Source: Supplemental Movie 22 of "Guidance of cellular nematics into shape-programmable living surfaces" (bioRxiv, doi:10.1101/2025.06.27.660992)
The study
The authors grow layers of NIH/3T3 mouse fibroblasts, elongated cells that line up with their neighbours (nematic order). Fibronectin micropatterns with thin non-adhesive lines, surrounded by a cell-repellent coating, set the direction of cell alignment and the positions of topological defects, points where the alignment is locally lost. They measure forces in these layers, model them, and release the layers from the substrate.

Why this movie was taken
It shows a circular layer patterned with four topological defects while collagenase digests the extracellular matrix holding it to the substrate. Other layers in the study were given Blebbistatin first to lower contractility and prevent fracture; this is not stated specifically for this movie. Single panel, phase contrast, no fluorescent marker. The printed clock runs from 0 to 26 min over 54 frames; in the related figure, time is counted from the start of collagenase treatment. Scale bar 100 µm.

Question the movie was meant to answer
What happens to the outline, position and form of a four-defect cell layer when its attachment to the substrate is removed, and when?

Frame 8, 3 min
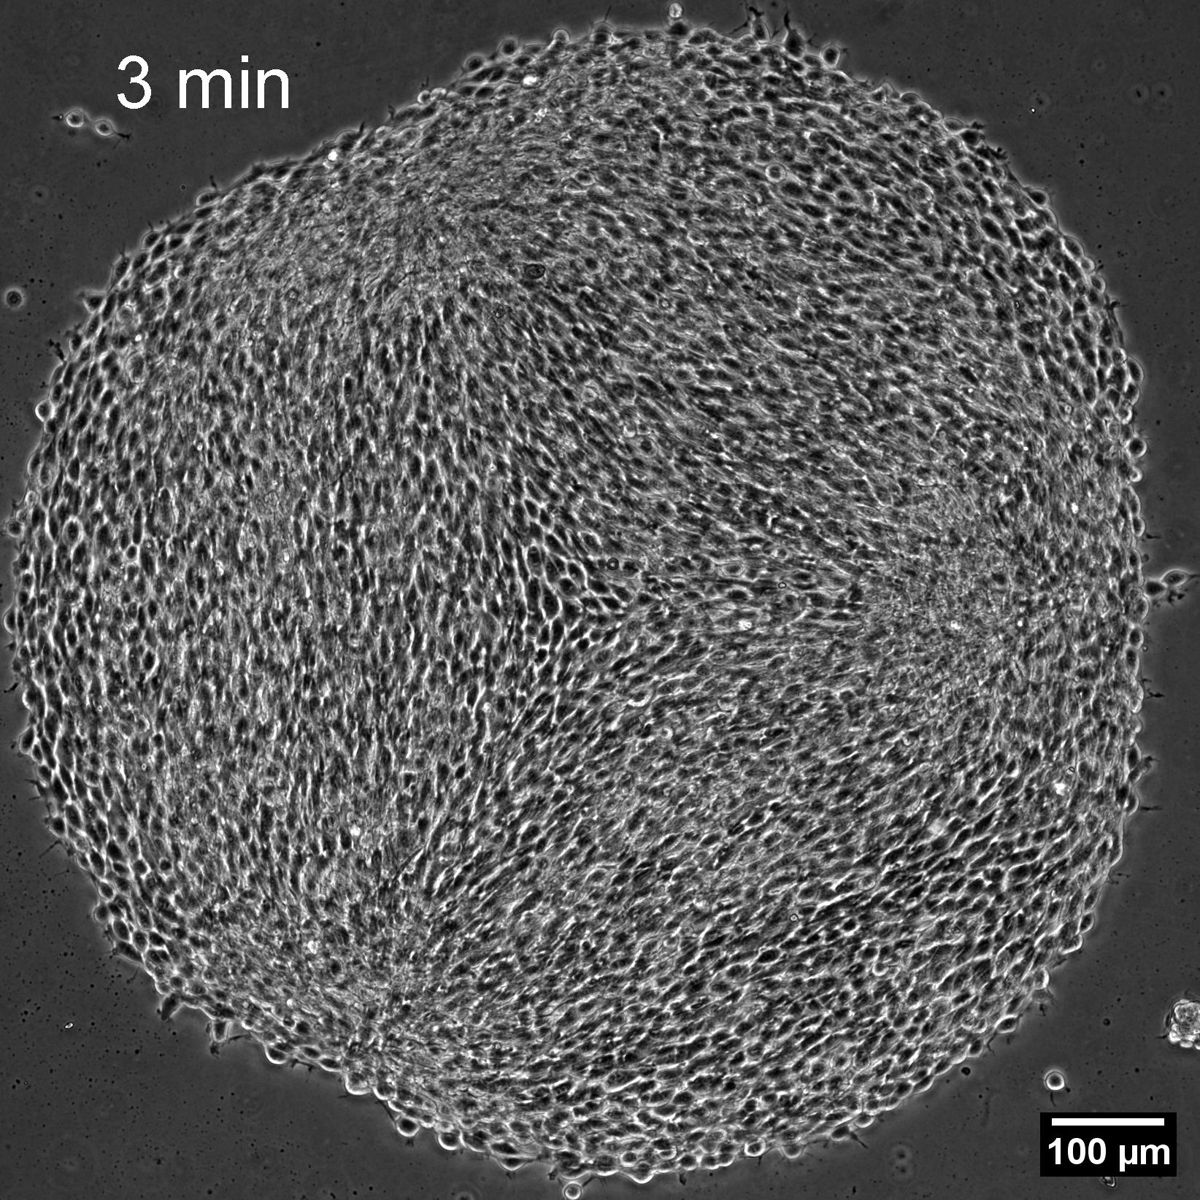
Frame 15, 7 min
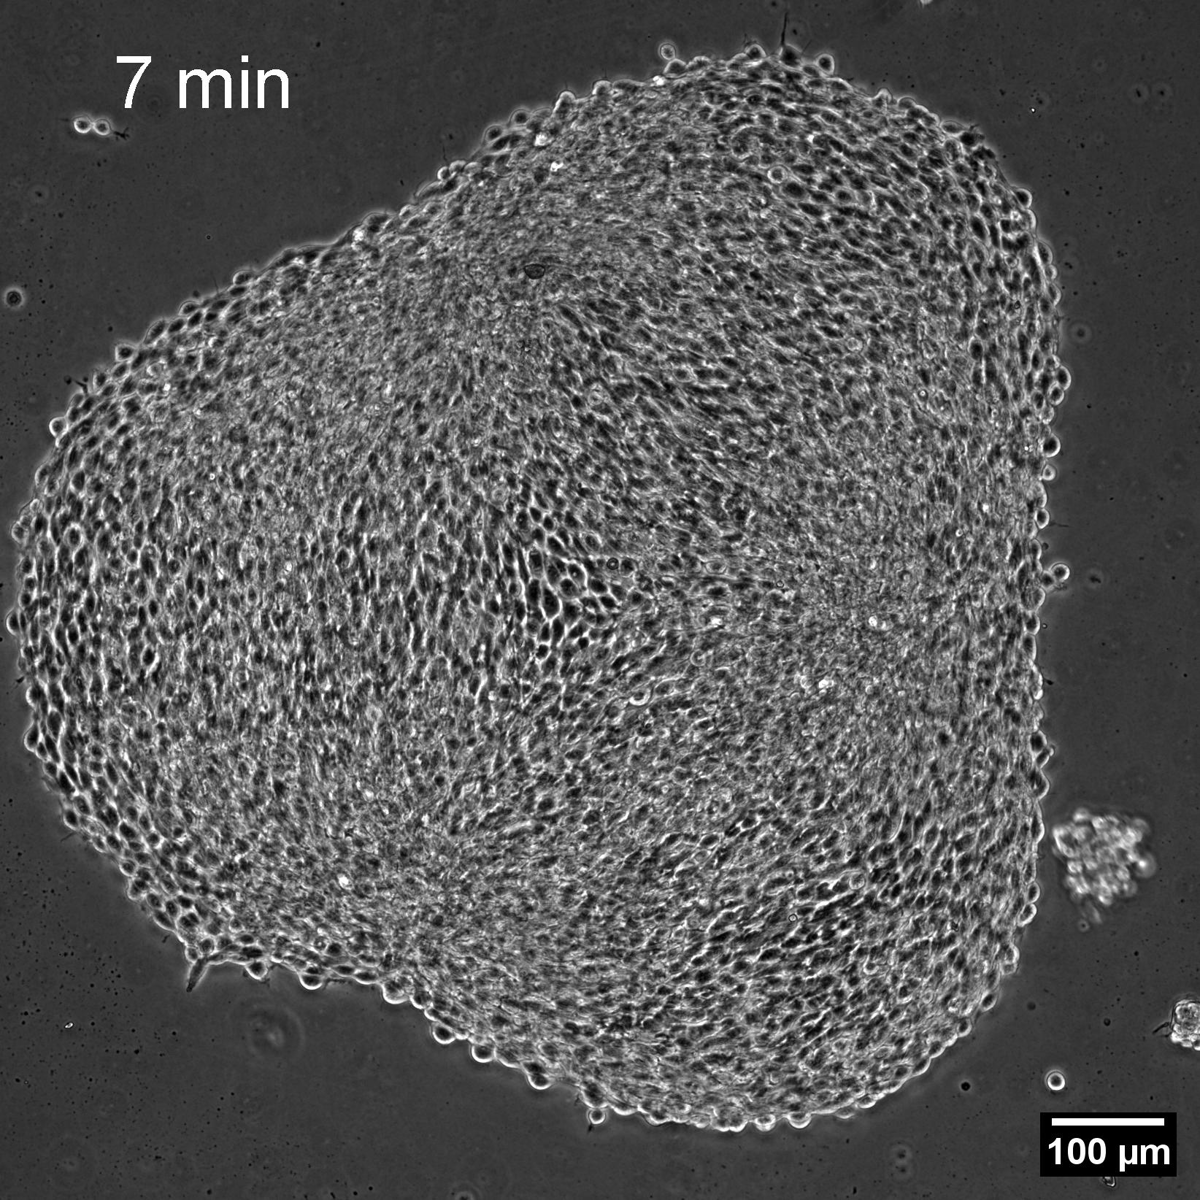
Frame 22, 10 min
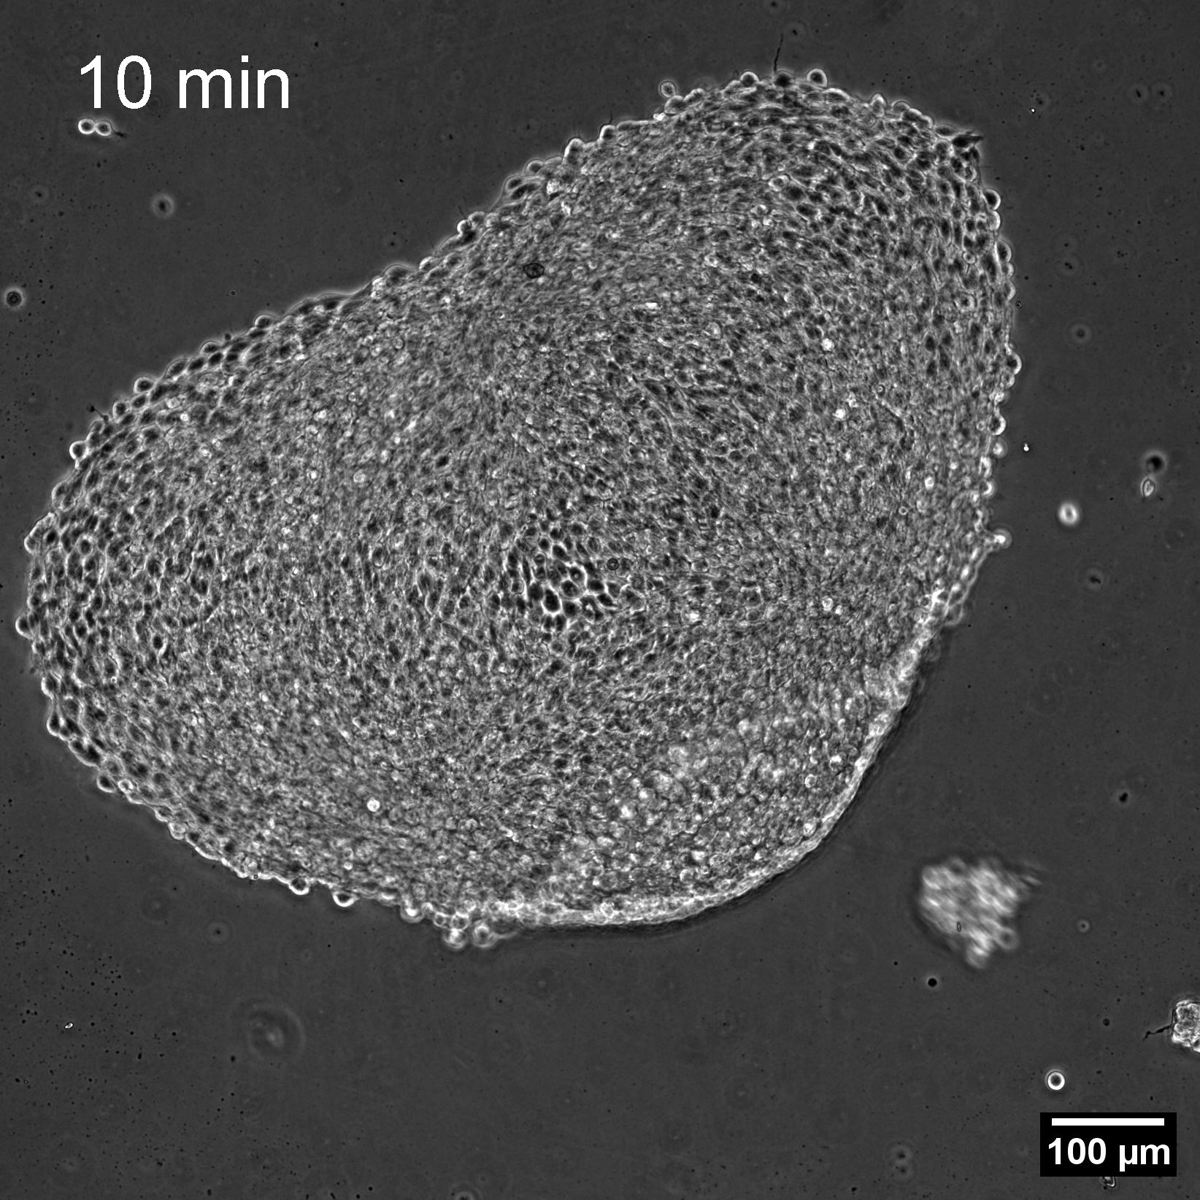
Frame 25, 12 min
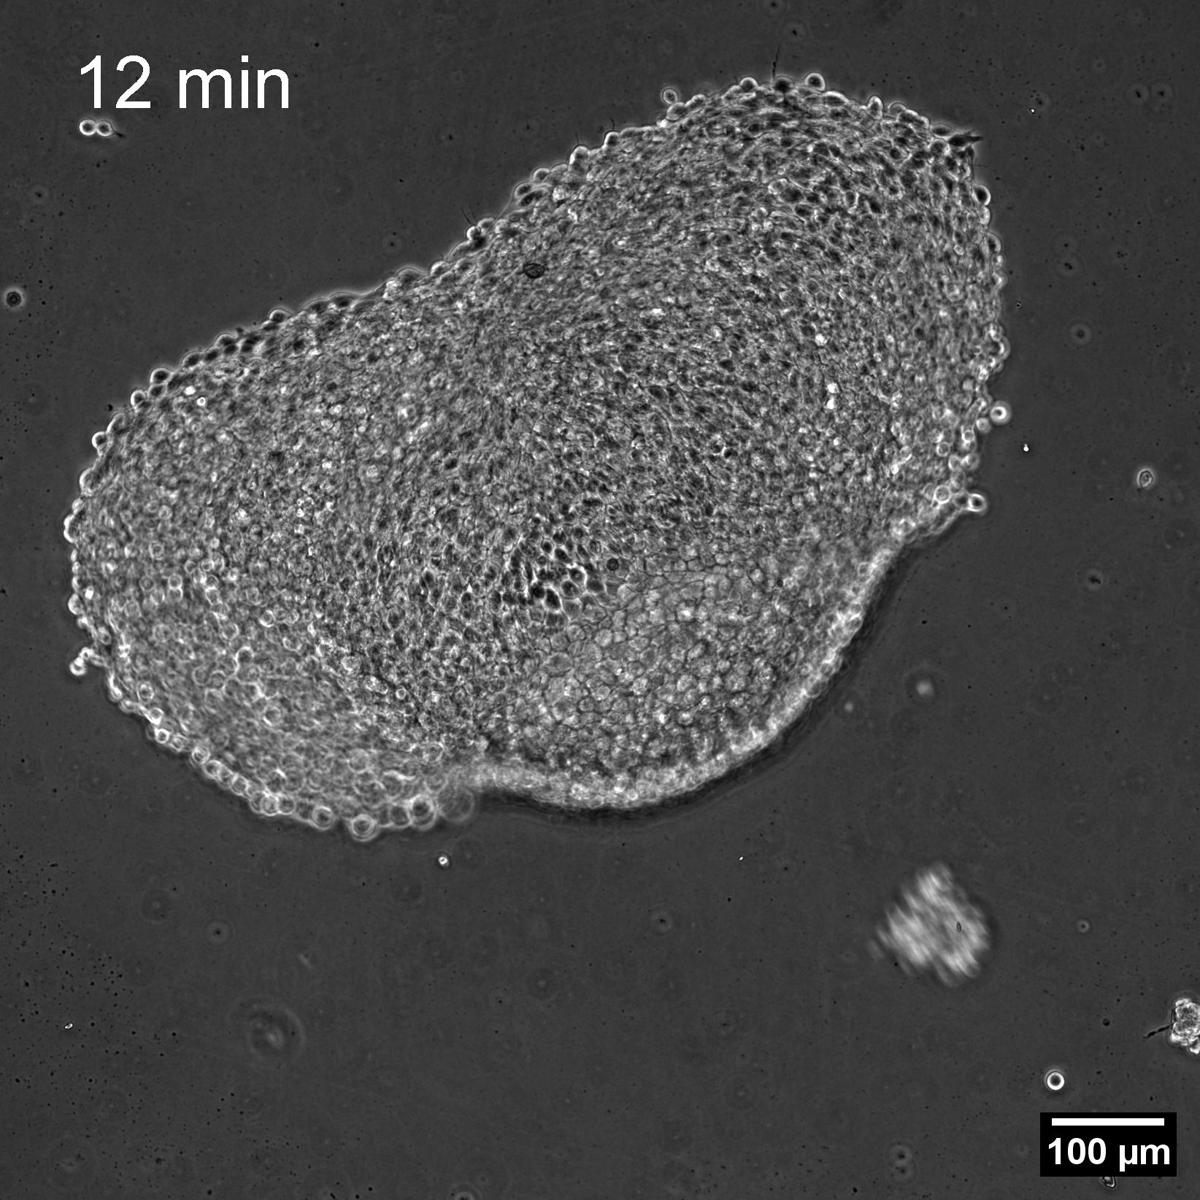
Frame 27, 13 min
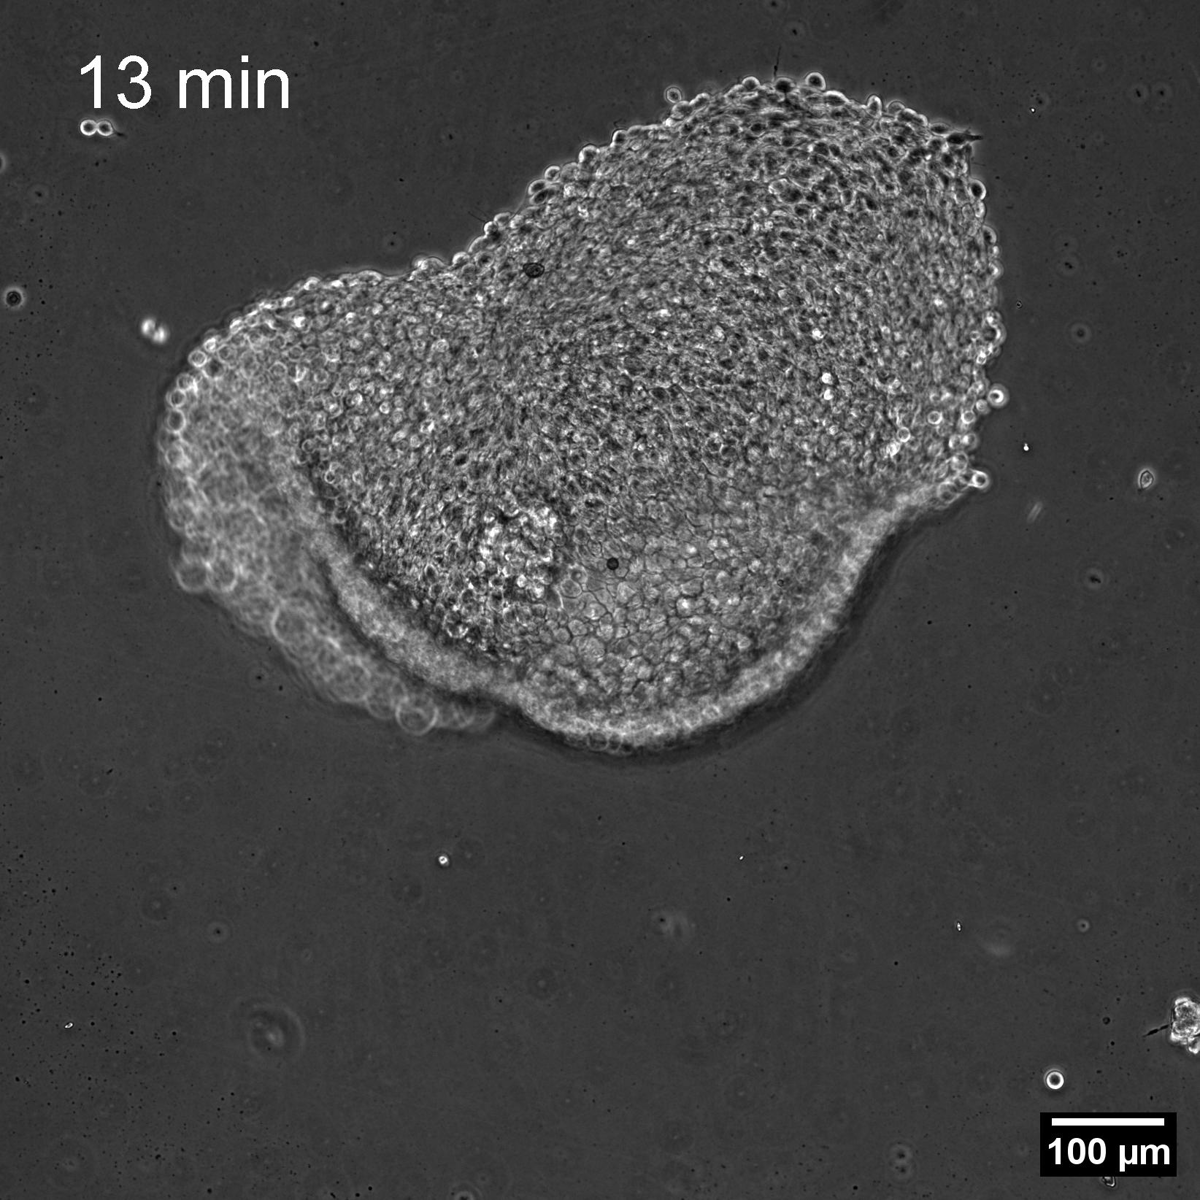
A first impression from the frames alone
Two-stage release: near-synchronous retraction at the +1/2 sites, then lobe detachment staggered over many minutes. Seen: all three +1/2 sides start drawing in within about a minute of each other (clock 2-3 min), and a nearly three-fold outline forms by 7 min. The nominally equivalent lobes then lift at about 8 min, about 11-13 min, and not fully by 26 min. Inference: the first stage looks set by the pattern. The second looks like nucleation of peeling, where small differences decide the order. Near-synchronous first retraction argues against a simple front of collagenase crossing the field as the cause of the later order. The defect pattern may therefore set the early outline reproducibly but not the final form.

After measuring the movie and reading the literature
Patterned cell sheet releases evenly, then unevenly
In one four-defect fibroblast sheet freed with collagenase, the rim pulled in from all three patterned sites within about a minute, but the three corners between them let go minutes apart and one stayed held to the end, so the sheet folded lopsidedly.

Not tested first: there is no four-defect replicate, no rotated layer and no adhesion signal. What follows is one layer, and its cause is inferred.

A disc of fibroblasts carries three +1/2 defects around a central -1/2 defect and is freed by collagenase. The timing the first reader described is real. Tissue at 3 of 3 +1/2 sites moves 10 px inward at frames 6, 7 and 8 and 50 px at frames 10, 11 and 12, about one minute apart. Their order is unresolved, since the right rim starts at the field edge and the rim mask ranks them differently. By frame 15 the outline is strongly three-fold. The lobe tips diverge: lower-right reaches 10% of the radius by frame 18 (about 8 min), left by frame 26 (about 12 min), upper-right not even 2% by frame 30, and it is in place at frame 54. Drift is below 0.5 px.

The two stages are joined. Retraction spreads along the rim from each site toward the lobes. Arrival is nearly but not fully symmetric: it comes within 15 degrees of the tips at frames 12/13 (lower-right), 14/15 (left) and 15/15 (upper-right). That order matches the later release. Loss of cell alignment by frame 15 ranks the same way, about 24, 20 and 18%. So the lobes differed slightly before any lifted, which speaks against purely random nucleation and leaves a mild gradient open.

Residual anchors remain the favoured cause: alignment also fades in the held lobe, and spiky rim cells there stay fixed. Two findings weaken it. The last-held corner is upper right in 2 of 2 multi-defect movies. A floating cluster touches the right rim shortly before the first lobe lifts. Later movement runs round the rim like a peel front, but dragging of the sheet biases that measure.

In the six-defect movie, 4 of 4 +1/2 sites start within about 30 s. Yet 4 of 4 corners lift within about 80 s; only inward travel is strongly uneven. Early synchrony repeats in 1 of 1 comparable movie, minutes-long lifting stagger in 0 of 1.

The paper reports the retraction, the triangle and three-fold final symmetry. Fig. 6A shows this layer ending one-sided, without comment; its model has no substrate release. Edge-led peeling of patterned 3T3 sheets is known (PMC13274700). What is left as new is modest: onset times and rim spread in one layer.

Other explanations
1. Mild enzyme, flow or field gradient (about 30%). For: flank arrival and coherence loss are already ranked lower-right, left, upper-right before lifting; the last-held corner is upper right in 2 of 2 multi-defect movies. Against: stage-1 sites start within 1 min; the two tracking methods give opposite orders, so no direction is established. Near-synchronous stage 1 excludes a slow front lasting many minutes, not a mild gradient. Chamber orientation is not recorded.
2. Pre-existing rim anchors as sole cause (about 13%; also a component of the best explanation). For: fixed spikes at upper right, debris at the held corner in Movie 24. Against: spikes stand round most of the rim at f1.
3. Knock from the floating cell cluster (about 4%). It touches the right rim at f12-14, before lifting at f16-17. Against: contact is roughly 30 degrees from the first lifting tip, and the flanks there were already moving at f12-13.
4. Artefact (about 1%): drift under 0.5 px; held lobe is an internal control with at most 5 px apparent motion.
5. Random independent nucleation at each lobe (the first reader's reading; about 2% as the sole cause). Untestable in one layer; the pre-lift ranking and the later rim order both speak against it.

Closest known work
Nearest opened: PMC13274700, Actuation of Cell Layers in Three Dimensions (passages read). Same: NIH/3T3 sheets with patterned alignment contract along the director and curve at defects; detachment spreads from a released edge. Differs: topographic PDMS, scalpel release, +1/-1 arrays. In the passages read, no timing at defect sites versus lobes. 
Source preprint 10.1101/2025.06.27.660992 (opened): already has retraction at +1/2 sites and the triangle.
Left as new: measured onset times in 1 layer, the rim spread toward the lobes, and minutes-long stagger with one held lobe.
Abstract only: PMC10019763, contractile nematic myoblasts with self-propelled +1/2 defects, no detachment; PMC10041104, dewetting versus buckling in delamination, not cells.
Six searches found no report of near-synchronous onset followed by staggered lobe release; openly licensed papers only.

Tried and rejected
Rim mask alone for stage-1 order: rejected, right rim begins at the field edge. Brightness-peak density: 38-41 per 10,000 px in all sectors, lobes 38.1 (upper-right), 38.5 (left), 39.6 (lower-right); a small difference of untested meaning. Two fully separate stages: rejected, continuous rim spread links them. My earlier claim of symmetric arrival at all tips: narrowed, lower-right leads by 1-1.5 min. One Movie 24 tracking run returned nothing, repeated. Lower-right coherence after f17 not used (lifting). Tracking through folds after f30 not used.

